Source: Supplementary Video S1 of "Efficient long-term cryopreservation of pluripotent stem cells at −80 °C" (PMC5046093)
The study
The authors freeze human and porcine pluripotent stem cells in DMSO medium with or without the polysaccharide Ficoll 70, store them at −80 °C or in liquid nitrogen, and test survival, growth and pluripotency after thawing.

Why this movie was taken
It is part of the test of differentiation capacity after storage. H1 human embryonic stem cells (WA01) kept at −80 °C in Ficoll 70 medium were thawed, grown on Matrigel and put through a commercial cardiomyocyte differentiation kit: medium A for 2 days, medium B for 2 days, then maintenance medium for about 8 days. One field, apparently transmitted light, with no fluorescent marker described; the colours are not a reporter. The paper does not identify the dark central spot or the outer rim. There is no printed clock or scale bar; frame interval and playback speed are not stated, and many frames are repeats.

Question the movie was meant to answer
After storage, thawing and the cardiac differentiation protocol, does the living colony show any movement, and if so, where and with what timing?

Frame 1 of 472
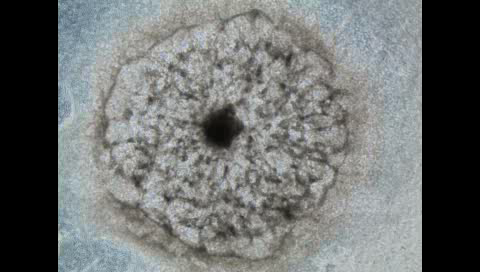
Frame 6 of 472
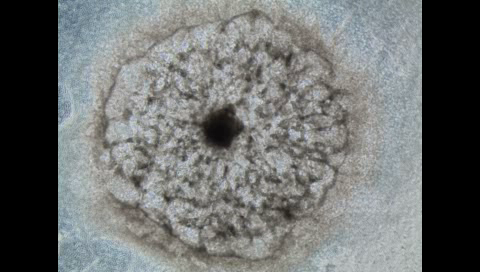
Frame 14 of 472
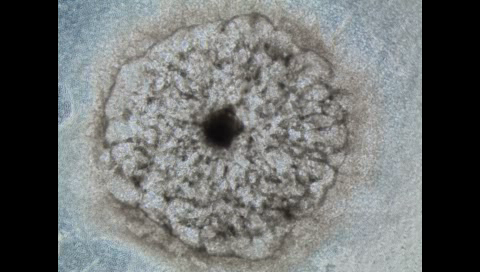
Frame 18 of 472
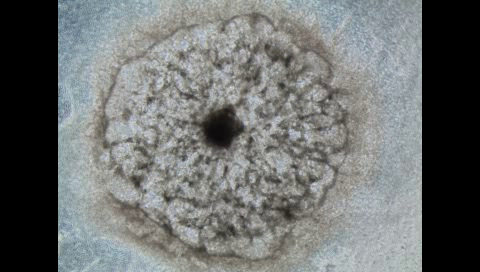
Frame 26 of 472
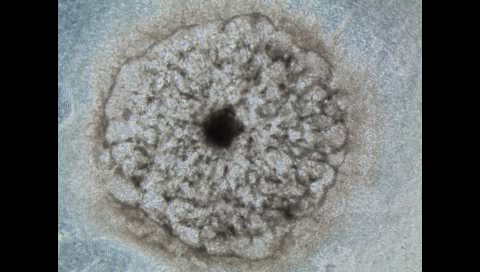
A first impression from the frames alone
One contraction circles the colony in a fixed direction, with no whole-colony beat. Seen: the flank, peaked lobe, neighbouring rounded groups, opposite side and distant margin contract in that order, clockwise as displayed, and the flank follows again. Some sector is contracted throughout the laps that could be followed. The kymograph supports the direction within one small region: in the first slow lap the rows nearer the bottom of the colony change at about frame 62, and those further along the rim at about frame 70. Established: coupled cardiomyocyte sheets and rings can sustain re-entrant waves. Inference: this is mechanical re-entry in a self-organised colony. The background asks only whether there is movement, so a circulating wave adds coupling and excitability, but it is also an arrhythmia-like state. Counting such a colony as 'beating' would hide that.

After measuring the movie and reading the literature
One contraction wave circles a heart-cell colony
In the one filmed colony of heart muscle grown from thawed human embryonic stem cells, a single contraction runs round and round the dark centre, clockwise on screen, and the colony is never seen to beat all at once.

First, what cannot be tested: there is one colony, one movie, no voltage or calcium signal, no cut ring and no clock. What follows is about movement in that colony; its electrical cause is inferred.

The colony does not beat as a unit. After removing repeated images, a contracted arc moves clockwise in 38 of 38 steps of the slow opening (1.66 laps) and in 54 of 54 steps after frame 240 (8.7 laps). Between 158 and 240 there are too few images per lap to tell. Motion timing rises round the ring in 36 of 36 ten-degree steps, and 200 shuffles of image order never did better than 33. The only phase singularity in the tissue lies inside the dark spot. In all 39 slow images 5-8 of 24 sectors are displaced, and in all 76 later ones 4-10. Displaced means contracted: tissue moves inward in 24 of 24 sectors and shrinks in 21. It contracts faster than it relaxes in 24 of 24, so the film is not a reversed alias.

Some measurements are less tidy. By half-rise onset, two of 24 sector transitions run backwards and one jumps by 12.8 frames, all in the upper right. A third of slow images show a stray second or third arc. Winding alone also passed in 5 of 100 shuffles.

The best explanation is re-entry around the opaque centre (about 85%). A pacemaker beside a one-way block in the untidy quadrant remains possible (about 10%). Whether the centre truly anchors the wave is inferred from position only.

The source paper says "colony of beating cardiomyocytes" and shows a still with TNNT2 staining. It does not report or plot the wave; its Supplementary Information file was not available. Nothing here ties the wave to freezing.

Such waves are known. Most moulded human rings in PMC7070090 start them unprompted, as do flat loops in PMC10850789, and some unguided HL1-6 colonies re-enter. What is left as new is narrow: a colony differentiated in place that made its own hub and circuit, about 0.76 mm across if the Fig. 4E bar holds, smaller than any HL1-6 colony tested there. It is a clean, unreported example of a known behaviour, and a reminder that "beating" can hide a rotating rhythm.

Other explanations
1. Pacemaker with one-way block, restarting each lap (about 10%). For: the untidy upper-right quadrant with a 12.8-frame jump and two backward onsets. Against: motion-energy timing has no seam there (36/36 steps, at most 4.0 frames per 10 degrees), no pause between laps, and it needs a firing period equal to the lap. Needs electrical mapping.

2. Two colliding fronts (about 1%). Against: net winding +1 and no backward step of the arc in 38/38 and 54/54 readable steps. Extra small arcs in 12/39 images are mostly stray sectors with noisier traces.

3. Near-synchronous beat with scrambled frames (<1%). Against: real order beats all 200 shuffles; never more than 8 of 24 sectors displaced in the slow part.

4. Aliasing that reverses direction (about 3%). Against: same direction at two sampling densities (16 and 54 degrees per image); fast rise and slow fall in 24/24, with displaced shown to be inward in 24/24. Frames 158-240 are under-sampled and give no support.

5. Passive dragging by one patch (<2%). Against: each sector takes its turn moving inward. Passive pull may explain the weak motion outside the rim.

6. Drift or focus (<1%): drift <= 0.1 px.

7. A true speed-up rather than a playback change at frame 157 (about 2%): same spatial pattern and arc before and after, abrupt change.

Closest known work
Nearest: PMC7070090 (opened in passages). hiPSC cardiomyocytes in moulded rings; re-entrant waves arise spontaneously, with one or two waves in 83.8% of 204 rings at day 6, about 2-4 Hz, about 2 cm/s. Same: an unpaced wave circling a closed human ring. Differs: pre-differentiated iPSC cells, engineered pillar, calcium imaging; published 2020. Left as new: a circuit in a colony differentiated in place, around its own dense centre, seen in one colony by motion only.

PMC10850789 (opened in passages): spontaneous waves in flat closed-loop hiPSC tissue; again an imposed loop.

PMC6004038 (opened in passages): spontaneous re-entry in HL1-6 colonies; 1 of 25 recordings at 3.5 mm2, the smallest size tested, 6 of 16 at 9.8 mm2; core perimeters 0.8-3.1 mm. Same: no guiding hole. Differs: a cell line, larger colonies on fibronectin spots, line-like cores.

Abstracts only: PMC7031392 (ring model), PMC5509676 (inducible rotors in hESC atrial sheets), PMC4452796 (spontaneous re-entry in rat monolayers). Kadota 2012 (human pluripotent cardiac sheets) and Gonzalez 2003 (chick rings) were seen only as references.

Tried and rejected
Winding number alone as proof: 5 of 100 shuffles passed. Whole-frame mean flow for timing: flat. Reading direction or laps from frames 158-240: under-sampled. Brightest-sector tracking: sometimes picks relaxing tissue. Onset times from sector state traces: noisy in the upper right, 2 of 24 transitions backward. Absolute lap time and speed: no clock. My first wording treated 3.5 mm2 as a minimum for HL1-6 re-entry; it was only the smallest size tested. Simultaneous beat, drift, collision and scrambled order were tested and rejected.

